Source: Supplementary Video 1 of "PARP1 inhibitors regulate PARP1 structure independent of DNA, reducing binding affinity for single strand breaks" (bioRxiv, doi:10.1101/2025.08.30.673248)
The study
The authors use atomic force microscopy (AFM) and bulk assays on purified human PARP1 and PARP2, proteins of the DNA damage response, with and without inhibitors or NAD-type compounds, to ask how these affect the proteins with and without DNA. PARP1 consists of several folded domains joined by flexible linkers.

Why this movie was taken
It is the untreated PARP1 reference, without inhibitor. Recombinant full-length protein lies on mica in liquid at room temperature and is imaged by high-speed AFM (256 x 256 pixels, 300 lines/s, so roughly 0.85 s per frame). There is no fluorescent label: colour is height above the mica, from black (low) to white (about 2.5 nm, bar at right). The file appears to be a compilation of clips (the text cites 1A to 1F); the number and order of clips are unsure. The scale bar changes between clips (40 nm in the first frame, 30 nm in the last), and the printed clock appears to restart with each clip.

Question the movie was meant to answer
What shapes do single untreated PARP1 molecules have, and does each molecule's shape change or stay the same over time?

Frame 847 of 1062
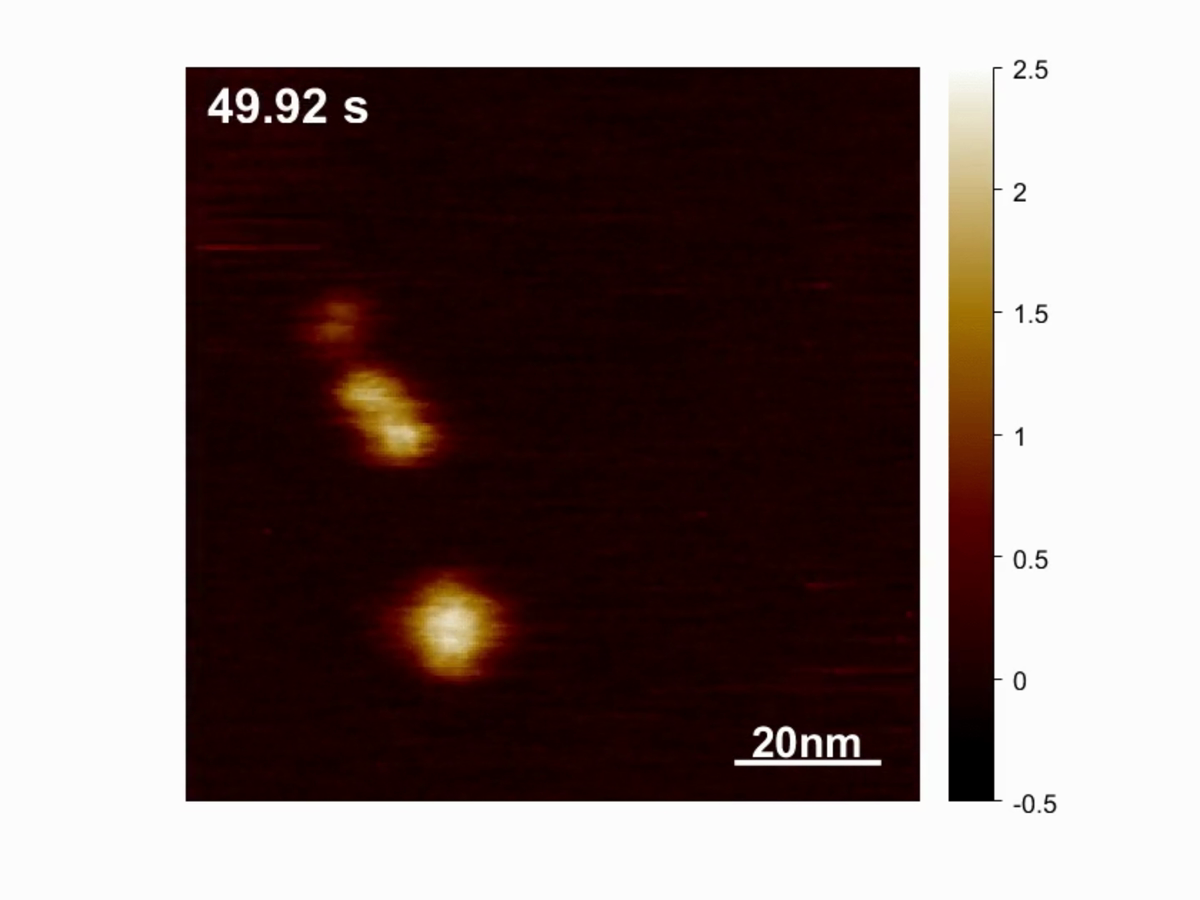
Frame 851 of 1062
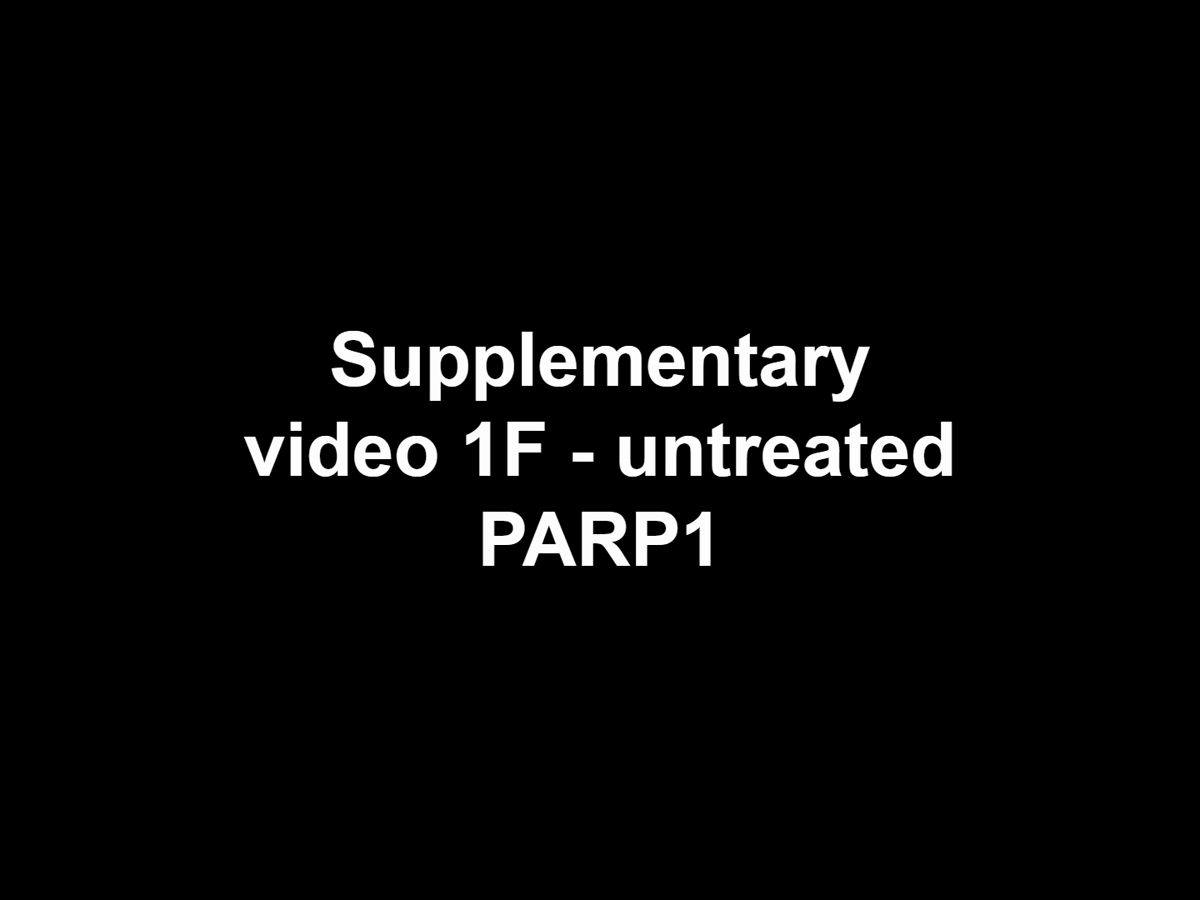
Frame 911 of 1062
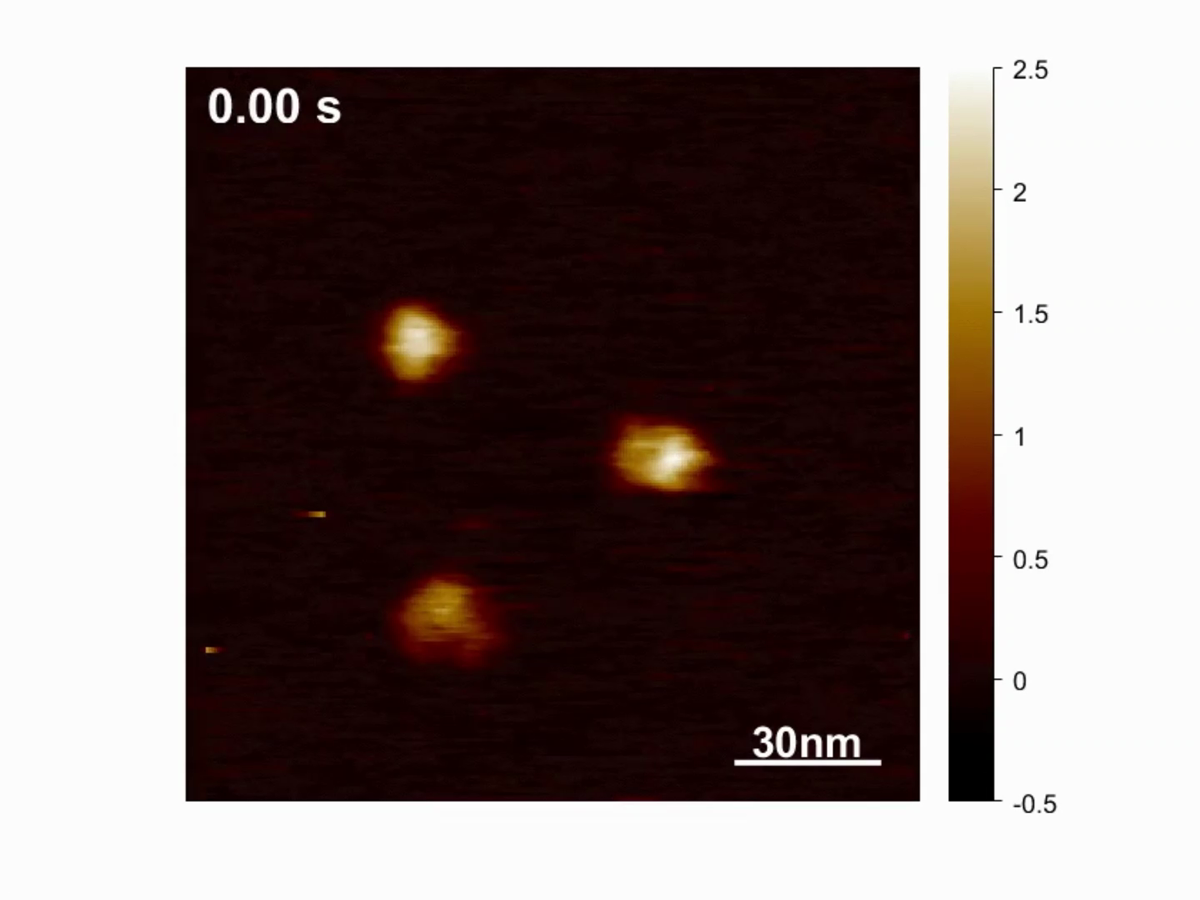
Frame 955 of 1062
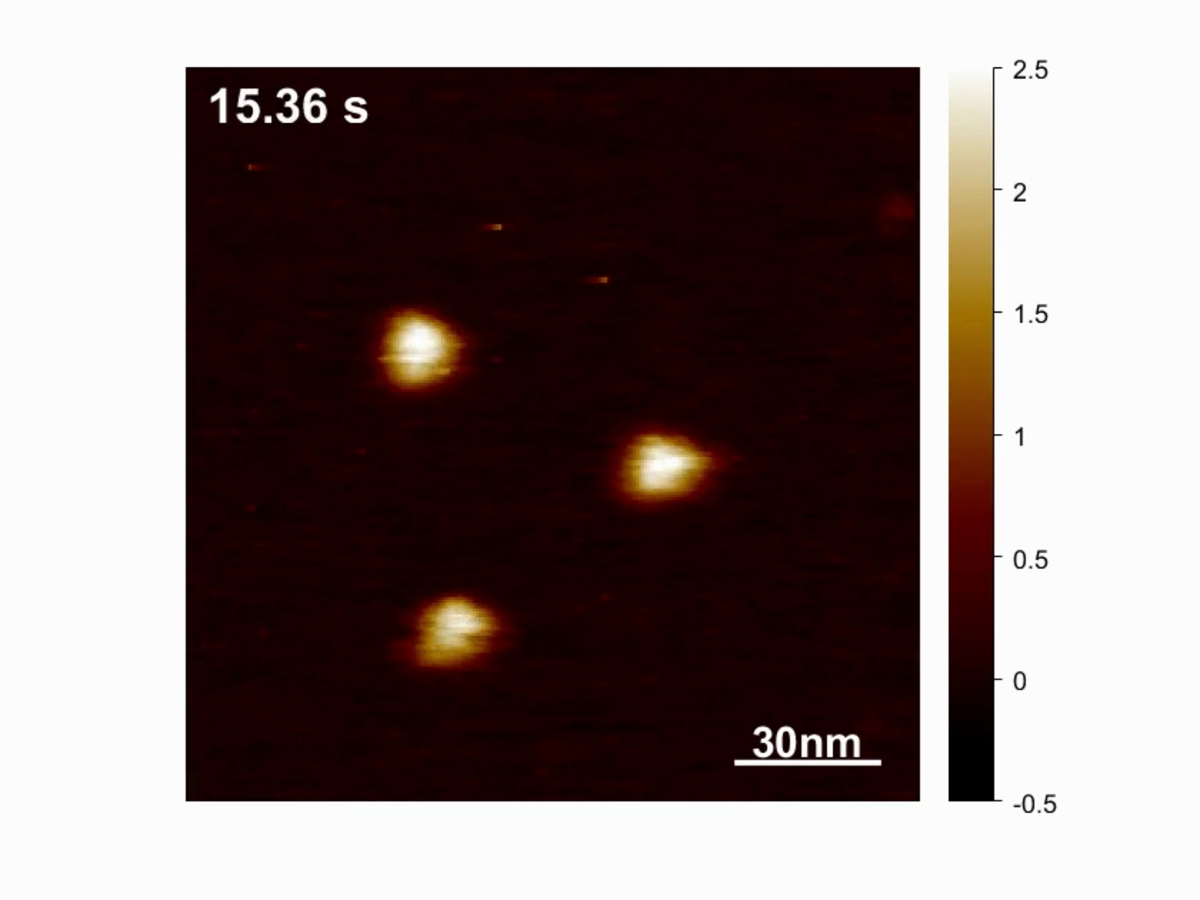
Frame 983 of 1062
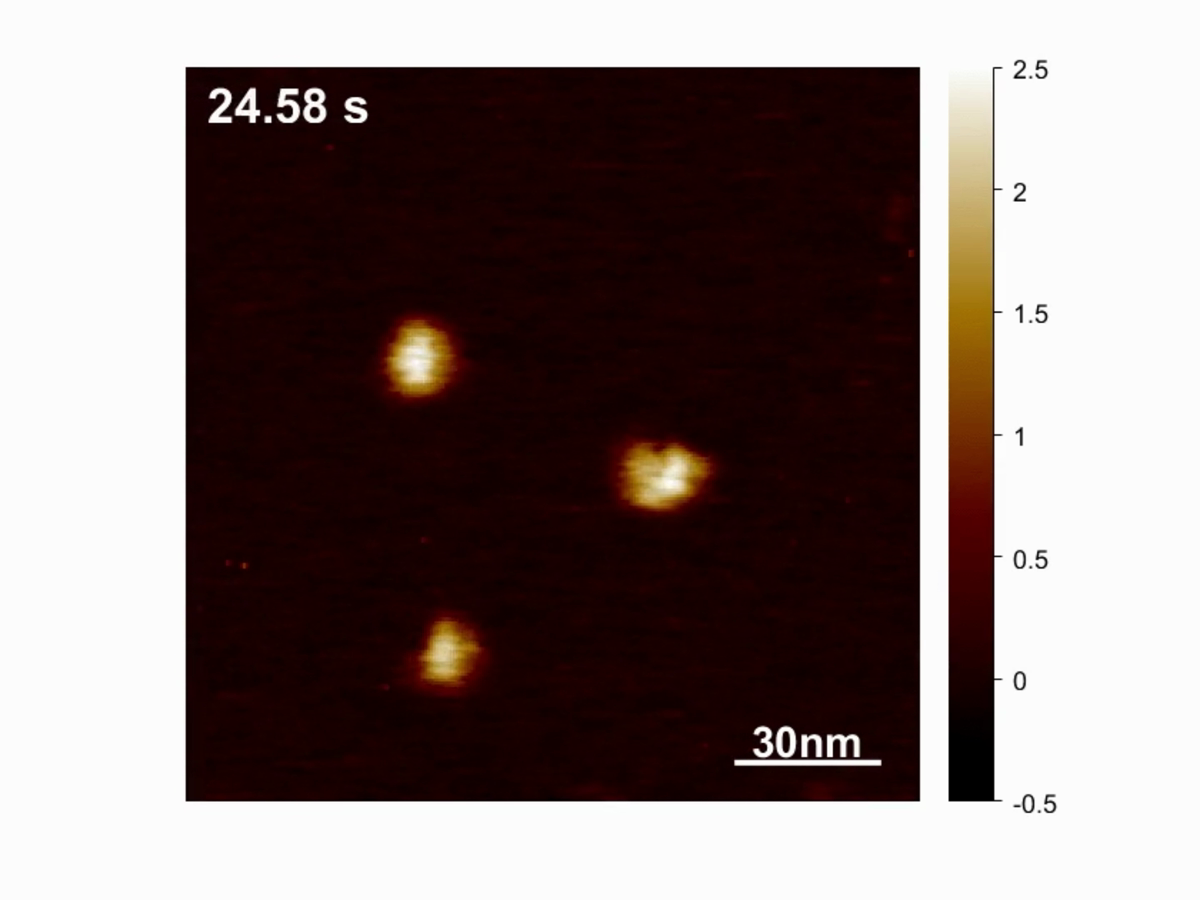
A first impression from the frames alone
A closed PARP1 bursts into a chain about 30 nm long and is one body again within about 2 s. Seen: the molecule is closed through 9.2 s, a ragged bridged chain at 10.2 s, shorter at 11.3 s and a single body by 12.3 s. Its main body is lower while the arm is out. This is the clearest case of a compact particle opening and re-closing, so compact and open forms may be interchangeable states of one DNA-free protein. Known: PARP1 domains are joined by flexible linkers and are largely independent without DNA. Inference: domain contacts released thermally and the linker retracted. Apparent volume rose about 40% while open, so brief contact with a loose fragment, tip broadening or tip pushing remain alternatives.

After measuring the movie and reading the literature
A compact PARP1 briefly opens, then recloses
In 1 of 3 molecules in one clip, and in only 2 of 51 scans, a compact untreated PARP1 particle stretched from about 18 nm to about 34 nm and was compact again about two seconds later; the authors already report that PARP1 switches shape, and the cause here (thermal motion, the tip or a loose fragment) is untested.

The tests that would settle the cause (trace and retrace, a force series, FRET in solution) cannot be run on the deposited movie. What follows is one event: 1 of 3 molecules in clip 1F, 2 of 51 scans, and 1 of 7 mostly compact untreated molecules in the automatic screen.

PARP1 is a chain of folded domains on flexible linkers. Without DNA the domains are thought to behave as beads on a string, touching at most transiently (PMC4678113). In clip 1F three compact untreated molecules sit on mica, and the first reader saw one burst into a chain and close.

That is real. Every scan is present. The particle is 18 nm long and 2.3 nm high at 9.2 s, 34 nm and 1.8 nm at 10.2 s, 26 nm at 11.3 s and 19 nm at 12.3 s, while its neighbours stay compact. The arm is bridged to the body, which does not move.

What opened is not settled. At 10.2 s the body held about 226 nm3, against 295 closed, and the total later returned to 312. That favours material leaving and rejoining one particle. Against it, apparent volume rose 50% and then 35%. A constant-volume model gives about 20%, and the trend across molecules covers two thirds of the rise in the first open scan but only one third in the second. Conserved mass is not shown.

Three more results count against simple reversible opening. The particle put out ragged spurs, then lost 28% of its apparent volume at about 20 s and did not open again, while neighbours changed by 9-11%. The tapping amplitude was 8 nm, against the 1-2 nm advised for gentle imaging. And PARP2, expected to be single-lobed, also shows a compact body with a ragged arm, there among loose debris. I found no clean repeat, but only two talazoparib clips and Video 1 were screened.

The source paper already says that untreated PARP1 molecules swap between single-lobed, two-lobed and extended shapes, shows one in Fig. 2A and plots the shape variance. It cites clip 1F for the compact form and, in what I read, does not mention this opening. What is left is one undescribed instance of reported behaviour. I put one particle's linked domains opening and regathering at about 50%, a fragment at about 25% and the tip at about 20%. It says nothing yet about PARP1 in general.

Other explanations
1. Loose fragment or second molecule touching briefly, or a particle that was PARP1 plus a fragment all along (about 25%). For: arm is half the total; the unexplained volume excess; a faint 0.35 nm smear about 28 nm away one scan earlier; permanent loss at about 20 s to about 210 nm3, near the body volume at 941; the PARP2 movie shows a ragged arm among debris; preparation purity about 95%. Against: similar smears occur in several other frames; body shrank in 941; the visitor would have to come and go unseen between scans.

2. Tip-driven opening (about 20%). For: jagged line to line; free amplitude 8 nm with setpoint about 7 nm, against 1-2 nm in an HS-AFM review (the setpoint ratio is similar); later loss could be tip damage. Against: two neighbours under the same tip stayed shut and the body did not shift. One force setting cannot exclude it.

3. Pure imaging artefact, such as tip change, streak or splice (under 5%). Against: only one molecule, over two separate scans with different shapes.

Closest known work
Nearest, opened: source preprint 10.1101/2025.08.30.673248: same movie and same claim of swapping between conformations. What is left as new is only this one undescribed instance, in the reverse order (closed-open-closed) and faster (about 2 s), in a clip cited for the compact form.

PMC4678113, Eustermann 2015 (opened): free PARP-1 domains are independent 'beads on a string', with inter-domain interfaces not strong enough to form 'except perhaps transiently'. Same expectation, not a single-molecule movie.

PMC9776203 (opened): HS-AFM review of linker-joined and disordered proteins; argues gentle tapping does not alter structure, at 1-2 nm amplitude. Different proteins.

PMC5681550 (opened): HS-AFM of flexible apo-Cas9. Different protein.

PMC13411425 (title and opening only, not opened): HS-AFM of multidomain glycosyltransferases.

Nine searches returned no earlier HS-AFM movie of PARP1 conformations.

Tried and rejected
Splice, duplicate frames, drift: rejected. 'Tip broadening explains the volume gain': rejected as a full explanation. 'Volume gain proves an added particle': also not established. Faint smear at 937 as arriving fragment: inconclusive. Flagged 'openings' in clip 1D (599, 625, 655) and talazoparib clip 2 (325, 383): streaks or passing debris (a check montage). Watershed split of 943 failed and is not used. Edge objects in a check are image-border artefacts, cropped out from a check. Tracks in 1A and 1B, and one in 1E, mix separate lobes; not used as rates.

